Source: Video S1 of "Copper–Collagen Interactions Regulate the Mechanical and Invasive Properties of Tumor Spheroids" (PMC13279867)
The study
The authors embed human glioblastoma cells (U251-MG) in a type I collagen gel (6 mg/mL) inside a PDMS microfluidic chip, where they grow into 3D spheroids. Copper chloride is given in the medium at several doses, from the start or from day 6, and the authors test what it does to spheroid growth, shape and invasive behaviour.

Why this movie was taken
It is the control, with no copper added, for comparison with copper-treated cultures filmed the same way (the text names Video S1 as the control; no treatment label is printed in the frames). Single brightfield view, 40X, no fluorescent marker, at 37°C and 5% CO2. Filmed after 9 days, every 20 min for 12 h according to the methods (a figure legend gives 2 min between its extracted images, so the interval is not fully certain). No clock is printed. Scale bar 20 µm. The black borders and white strips at the left edge are not part of the sample.

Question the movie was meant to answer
How do the spheroids and any protrusions at their edges behave over time in collagen without copper?

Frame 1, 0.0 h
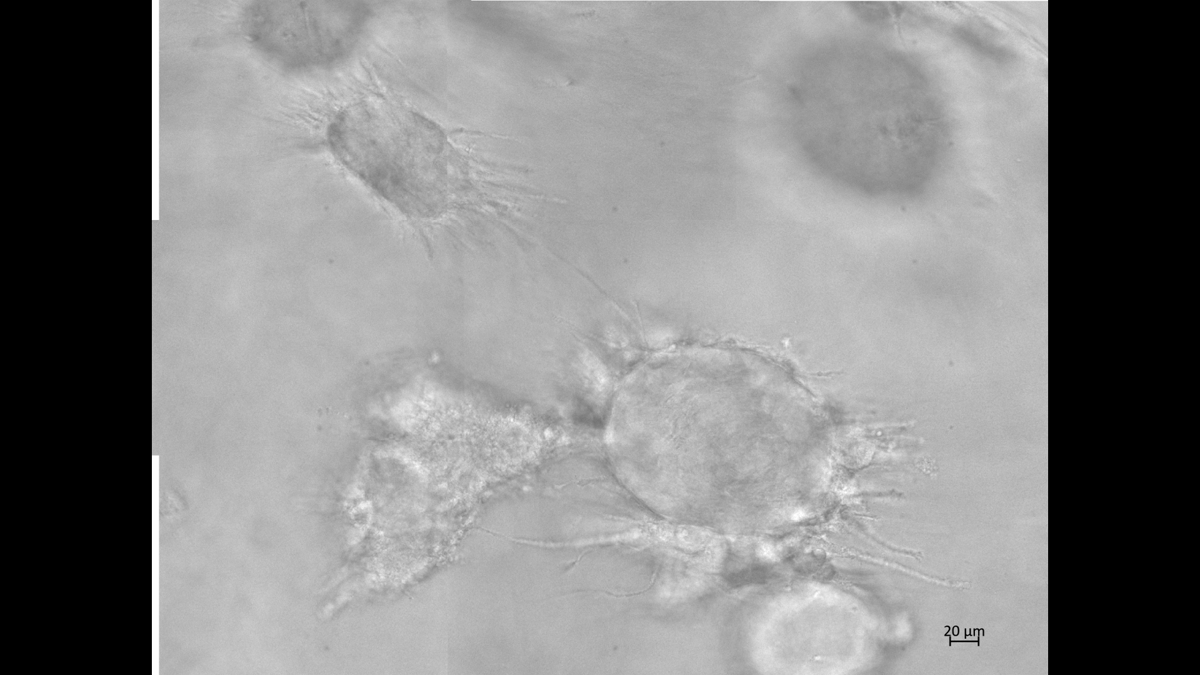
Glioblastoma cells have grown over nine days into compact multicellular spheroids, held together by cell-cell adhesion and anchored in a dense type I collagen gel. At such a surface, cells normally probe the matrix with actin-rich protrusions, grip fibres through integrins and pull with actomyosin. To invade, they must also squeeze through the pores or cut collagen with proteases such as MT1-MMP. This copper-free culture sets the baseline for how much of that happens unprompted.

The cells are already engaged with the matrix. The largest spheroid in focus, roughly 150 µm across, keeps a smooth, taut border, so its core is cohesive, yet cells at its margin send out processes tens of micrometres long, some branched or curved. These cluster on certain flanks, so the edge is polarised rather than uniformly active. A smaller neighbour bristles with finer, straighter extensions at both ends, and a thin strand spans the gap between the two; it could be a cell process or collagen drawn taut by traction. A granular, irregular cell mass tapers into a bridge toward the large spheroid, either cells spreading out or a looser, possibly deteriorating aggregate. The rounded bodies out of focus are probably spheroids at other depths. One frame cannot show whether the protrusions are advancing, retracting or stable.

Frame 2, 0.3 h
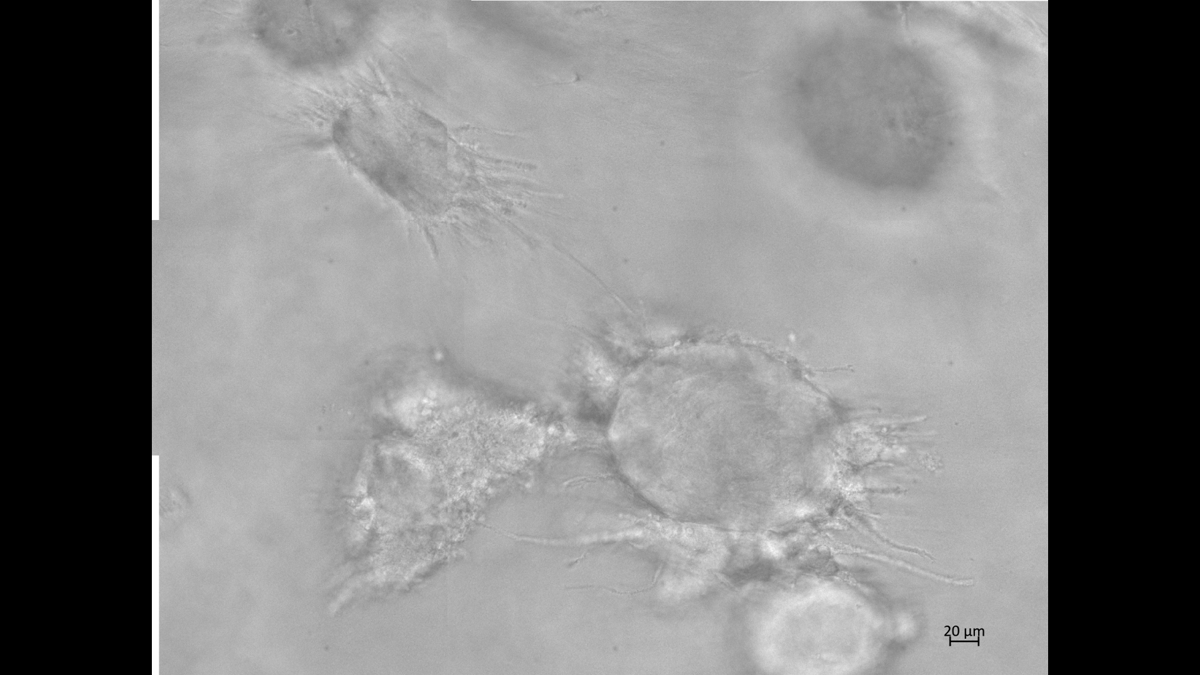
The spheroids hold their shape and their grip on the collagen over this interval, with no clear invasion step. The large spheroid keeps its taut outline, and the long processes on its flanks keep their number and branching. All the spheroids and their processes shift together by several micrometres while the focus changes slightly. This is gel or stage drift rather than migration, and it could also explain why some fine extensions look fainter.

Two processes on the large spheroid may have lengthened: a thin one on the upper flank by about 3 µm, and the shorter of the two lower processes facing away from the granular mass by about 5 µm. Both gains are too small to call growth yet. Individual filopodia typically turn over within minutes, so processes that persist like this are probably sturdier extensions, stabilised by integrin adhesion and perhaps microtubules; in breast cancer spheroids in collagen, protrusions of this length need both actin and microtubules [PMC10605924]. The strand between the two spheroids also stays straight, consistent with sustained tension, but this still does not tell a cell process from aligned collagen.

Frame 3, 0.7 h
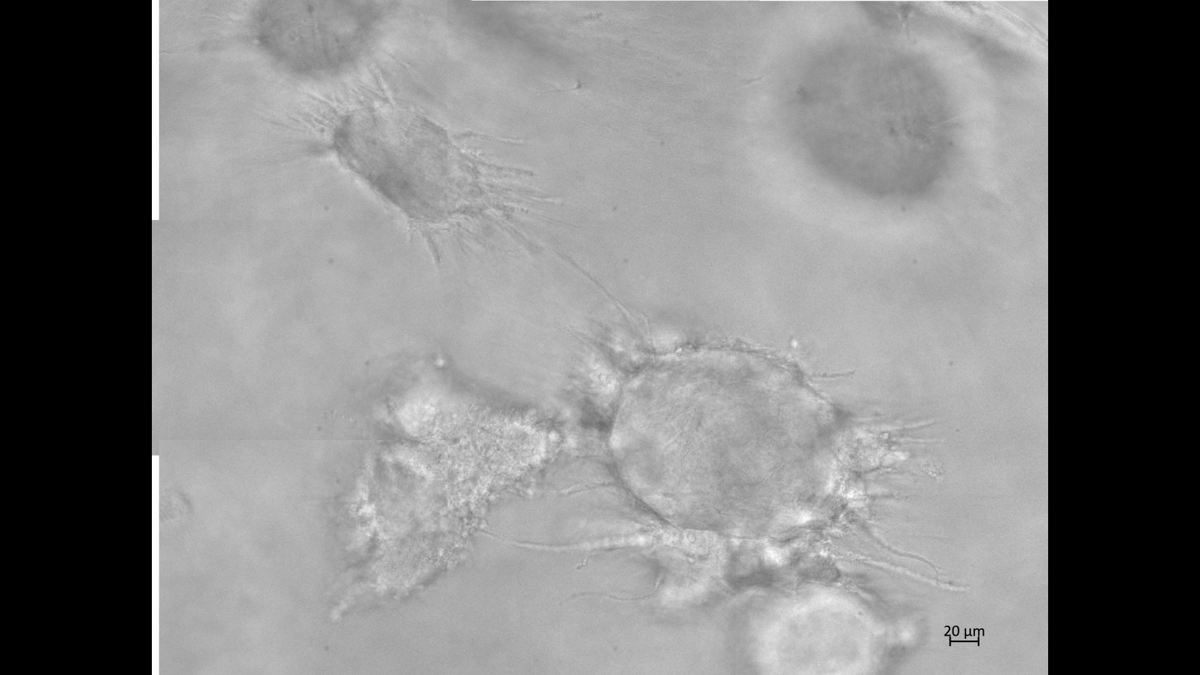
One of the large spheroid's processes is now clearly extending, while its neighbours make small adjustments and their bases stay anchored. On the flank facing away from the granular mass, the shorter of the two lower processes reaches roughly 10 µm farther, once the shared downward drift is discounted, and splits near its tip, with one branch meeting the long process beside it. Splitting at the tip fits an actin-rich end testing two paths through the gel. The long process itself ends perhaps 5 µm shorter, and the short hooked branch on the opposite side has drawn back a few micrometres. Extension and withdrawal so close together suggest that adhesion is decided locally, process by process. The upper-flank process did not keep lengthening, which weakens the earlier hint of growth there.

The inter-spheroid strand meets the large spheroid through a forked foot, seen more sharply now than before; a branched cell process or a split collagen bundle remains possible. The granular mass and its bridge keep their shape, with no visible cell transfer.

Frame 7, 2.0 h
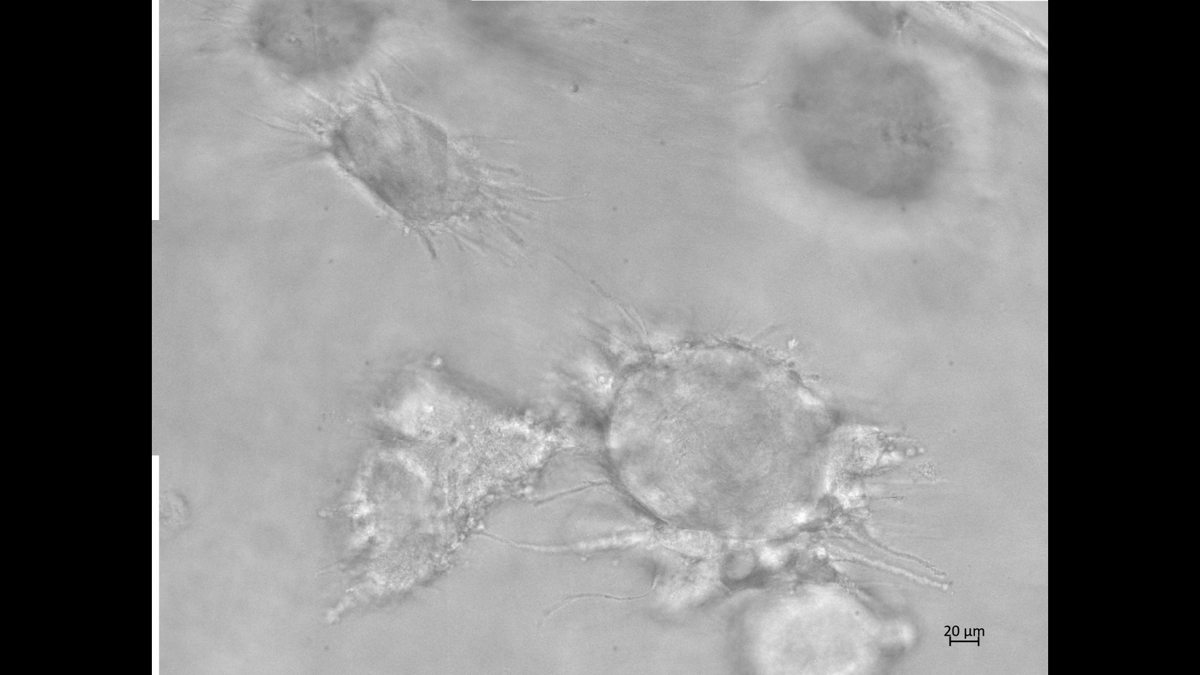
The spheroid margin is now remodelling in opposite directions at neighbouring sites, while the spheroid bodies stay put. On the flank away from the granular mass, the forked lower process extends about another 20 µm by 1.3 h, then gives nearly all of it back by 2.0 h; the long process beside it ends roughly 12 µm shorter. These swings match the 21-25 µm per hour reported for long protrusions of breast cancer spheroids in collagen [PMC10605924]. The upper-flank process shrinks to a beaded stub after 1.3 h. Facing the granular mass, the curved lower process and the one above it each reach perhaps 10-20 µm farther. Nearby fine processes give way to a thicker, pointed lobe, perhaps cytoplasm filling a path opened by thinner extensions.

The inter-spheroid strand also proves to be partly cellular. From about 1.3 h its thick portion withdraws some 30 µm toward the large spheroid behind a dark, swollen tip, as expected when tip adhesions release and actomyosin shortens the shaft. A thinner line is left along the same path; it could be collagen, a retraction fibre or a process from the smaller spheroid.

The granular mass shows fine spikes along its outer edge from about 1.3 h. If these are cell protrusions, they weaken the earlier idea that it is deteriorating. No cell has visibly detached into the collagen.

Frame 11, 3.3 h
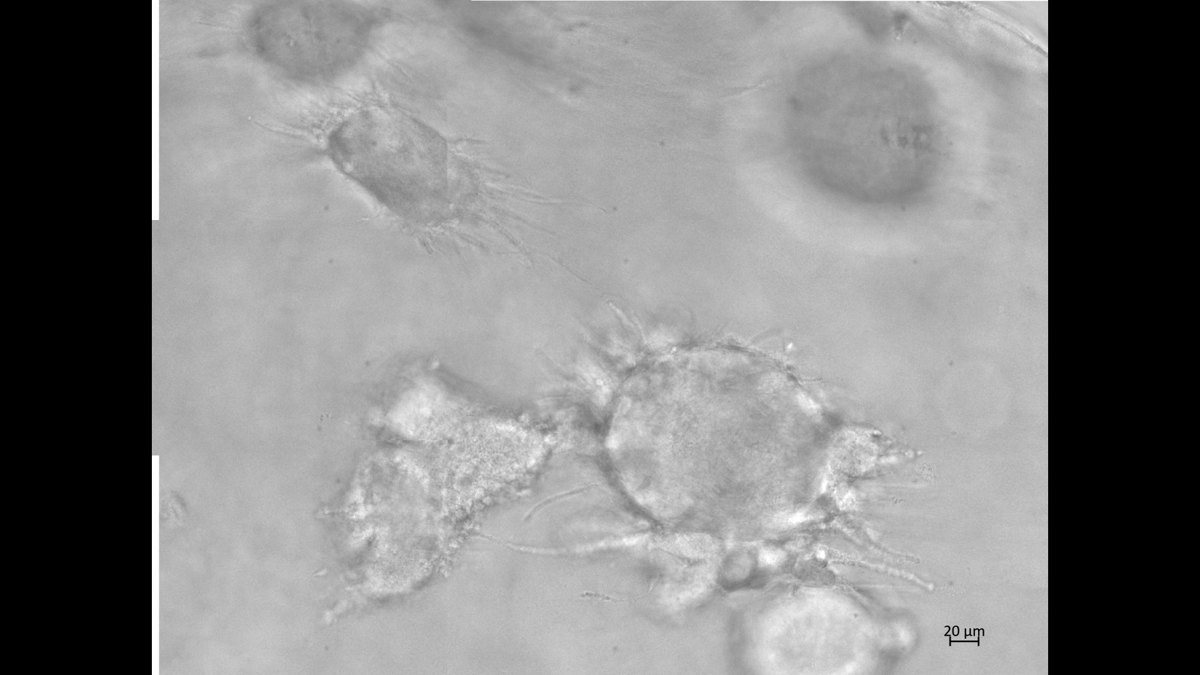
Withdrawal now leads at the large spheroid's margin. On the flank away from the granular mass, the long lower process ends roughly 10 µm shorter, continuing its slow retraction, and its forked neighbour loses about 15 µm. Facing the granular mass, the curved process that had advanced draws back by nearly 30 µm. Its outer part thickens and darkens by 3.3 h while only a faint link joins it to the lower lobe, which fits a process shortening with its membrane piling up near the tip rather than one breaking off. The process above it bends further downward at its tip, while the thick straight one holds, probably on firmer adhesions.

The large spheroid's share of the inter-spheroid strand shortens by about another 15 µm and buckles near its end, as a shaft would when it loses tension. The thin line left behind still runs straight from the smaller spheroid, so something other than that process carries it. One fine extension from the smaller spheroid reaches perhaps 15 µm farther, though focus could contribute.

Both bodies stay compact and no cell visibly leaves: this looks like exploratory probing without committed invasion.

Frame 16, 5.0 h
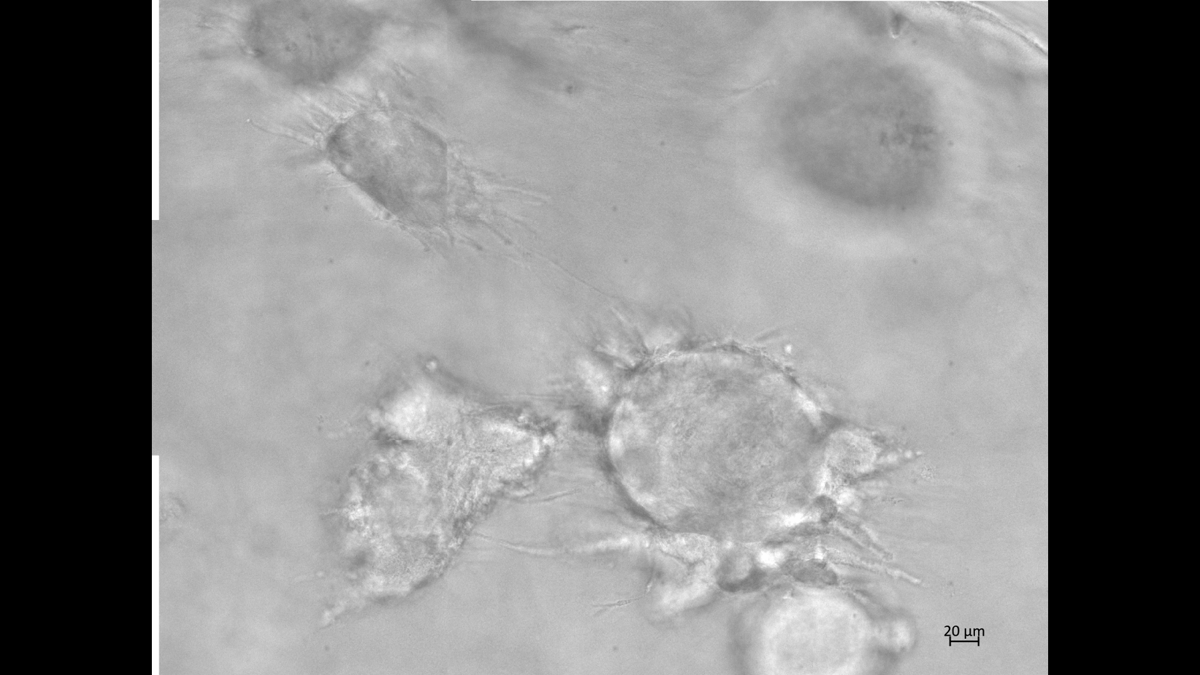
Retraction now dominates on both in-focus spheroids, without the bodies breaking cohesion. The smaller spheroid's longest fine extension, which had advanced, shortens gradually after about 3.7 h and ends perhaps 40 µm closer to the body, leaving a more compact fan; its neighbours there change less. On the large spheroid, the long lower process withdraws about another 10 µm and the one above it 15 µm or so, while the pointed lobe beside them holds its reach. Failed or weakened tip adhesions, followed by actomyosin contraction, would fit this, although focus loss may exaggerate some lengths.

The curved process beneath the spheroid shows that retraction can reverse. It draws in by about another 15 µm to a beaded stub at 4.0 h, then sends a thin, forked tip some 10 µm back out by 5.0 h, still joined to the lower lobe. Renewed actin assembly at a surviving tip is the likely cause.

The thin inter-spheroid line is straight and easier to follow, so it outlasts nearby extensions, consistent with a stable tether or tensed collagen. No cell visibly detaches, leaving invasion at the level of reversible probing.

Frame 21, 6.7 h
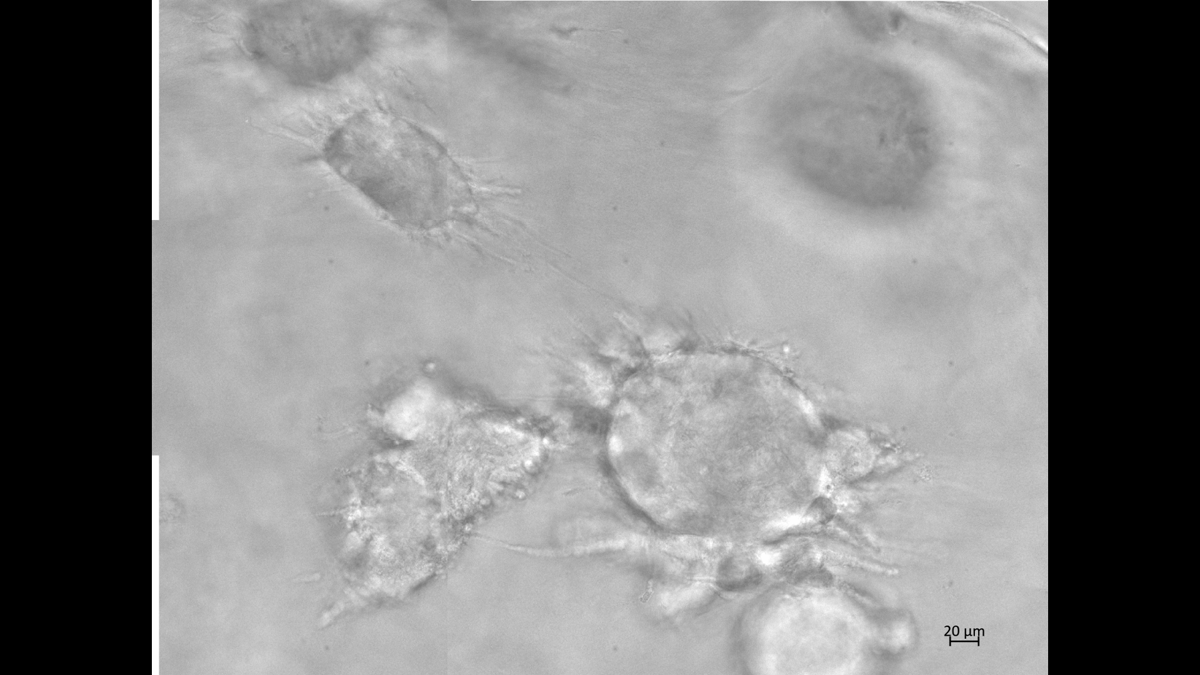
Withdrawal continues on both in-focus spheroids, while their bodies stay compact and anchored. On the large spheroid's flank away from the granular mass, the long lower process loses roughly another 15 µm and its neighbour perhaps 10 µm. Their bases hold, as expected if tip adhesions yield and actomyosin reels the shafts in. The smaller spheroid's fan also ends about 15-20 µm closer to its body.

Facing the granular mass, the forked process beneath the large spheroid gives up its brief regrowth: it shortens step by step by about 35 µm after 5.3 h, leaving a short hooked stub on the lobe. Its gradual, attached shortening favours true retraction over loss from the plane. The process above it is reduced to an isolated segment, for which focus remains a possible cause. The thick straight process beside them holds its reach, which supports firmer adhesion there, and the thin inter-spheroid line persists.

The granular mass keeps its spikes, and a thin extension becomes traceable from its outer edge. It also gains small rounded beads on the side facing the large spheroid. These could be membrane blebs, contractile or stress-related, or simply sharper surface detail. No cell visibly leaves.

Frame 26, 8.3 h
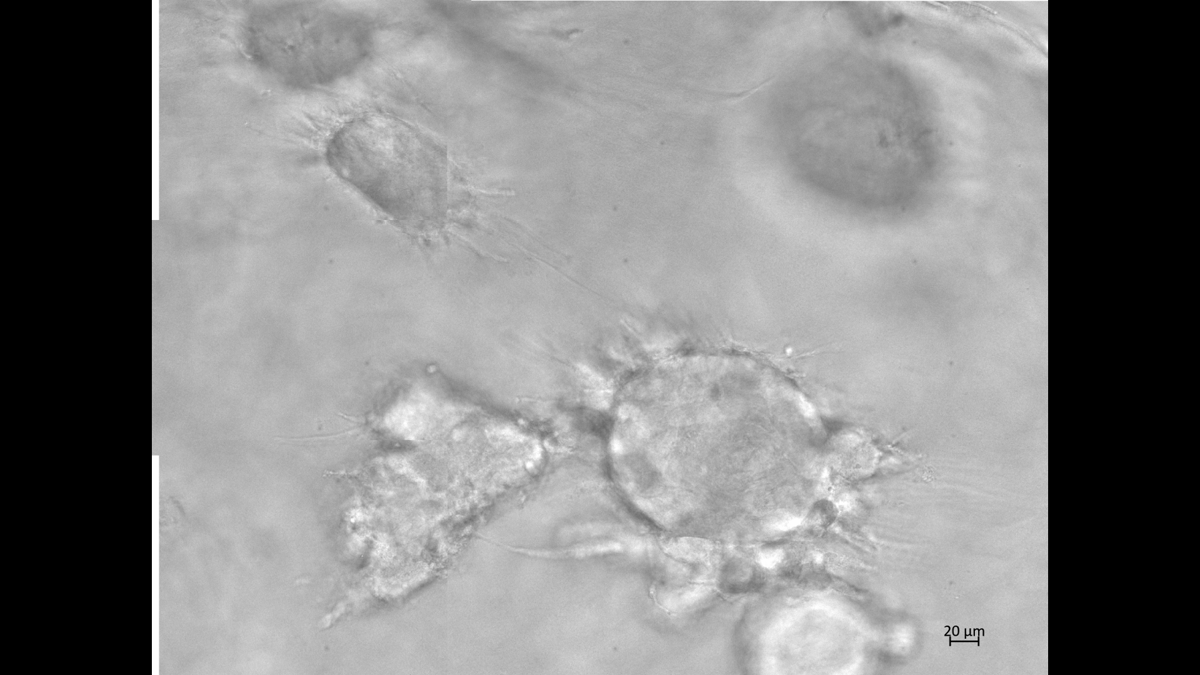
The system now divides between withdrawal and sustained new outgrowth. The large spheroid keeps drawing in its long lower process, by roughly another 15 µm, on the flank away from the granular mass, while its body stays round and anchored. This fits continued adhesion release and actomyosin retraction. The thick straight process and the thin inter-spheroid line again persist, supporting longer-lived anchorage.

Elsewhere, processes advance. A thin extension on the granular mass's outer edge lengthens frame by frame by some 20 µm, to about 60 µm, a progression that favours actin-driven growth over a process entering focus. Living, motile cells there argue against a deteriorating mass. Thin processes on the large spheroid's flank facing the smaller spheroid reach about 25 µm farther, and a short filament appears on its upper flank from about 7.3 h. Beyond the pointed lobe, faint parallel lines have become distinct in the gel; they may be fine processes or collagen being drawn into alignment.

The mass loses many of its marginal beads, so these were perhaps transient blebs rather than progressive deterioration; focus could also hide them. The smaller spheroid's straight edge is an image-stitching seam, not contraction. No cell visibly leaves.

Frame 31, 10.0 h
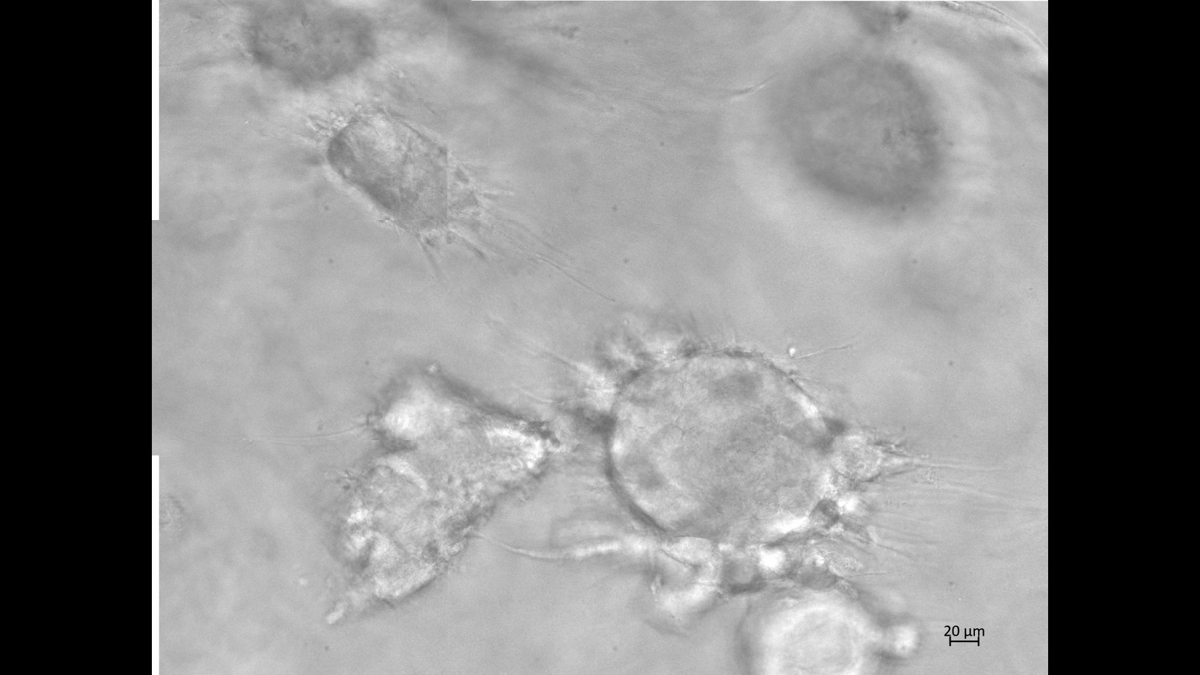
Outgrowth now leads at most sites, while the spheroid bodies stay compact and anchored. The granular mass's outer extension gains about another 20 µm, a steady pace of some 13 µm per hour, which suggests continuous actin assembly with adhesions that hold. The filament on the large spheroid's upper flank lengthens by roughly 10-15 µm beside a nearly stationary bead. Thin processes facing the smaller spheroid extend a further 15-20 µm toward it, and the smaller spheroid gains a fine process on its own lower side, pointing into the same gap.

The flank away from the granular mass is the exception: the long lower process completes its withdrawal to a rounded, beaded stump. Beyond the pointed lobe, long, straight, fine lines strengthen and can be followed farther out. They could be new extensions or collagen aligned by traction. The stub beneath the spheroid is reduced to a short, slender remnant.

The thick straight process keeps its reach. The inter-spheroid strand, which had run to the large spheroid's edge, now ends in a distinct dark tip just short of it, a first hint that this contact is failing. No cell visibly leaves, so this remains renewed probing rather than invasion.

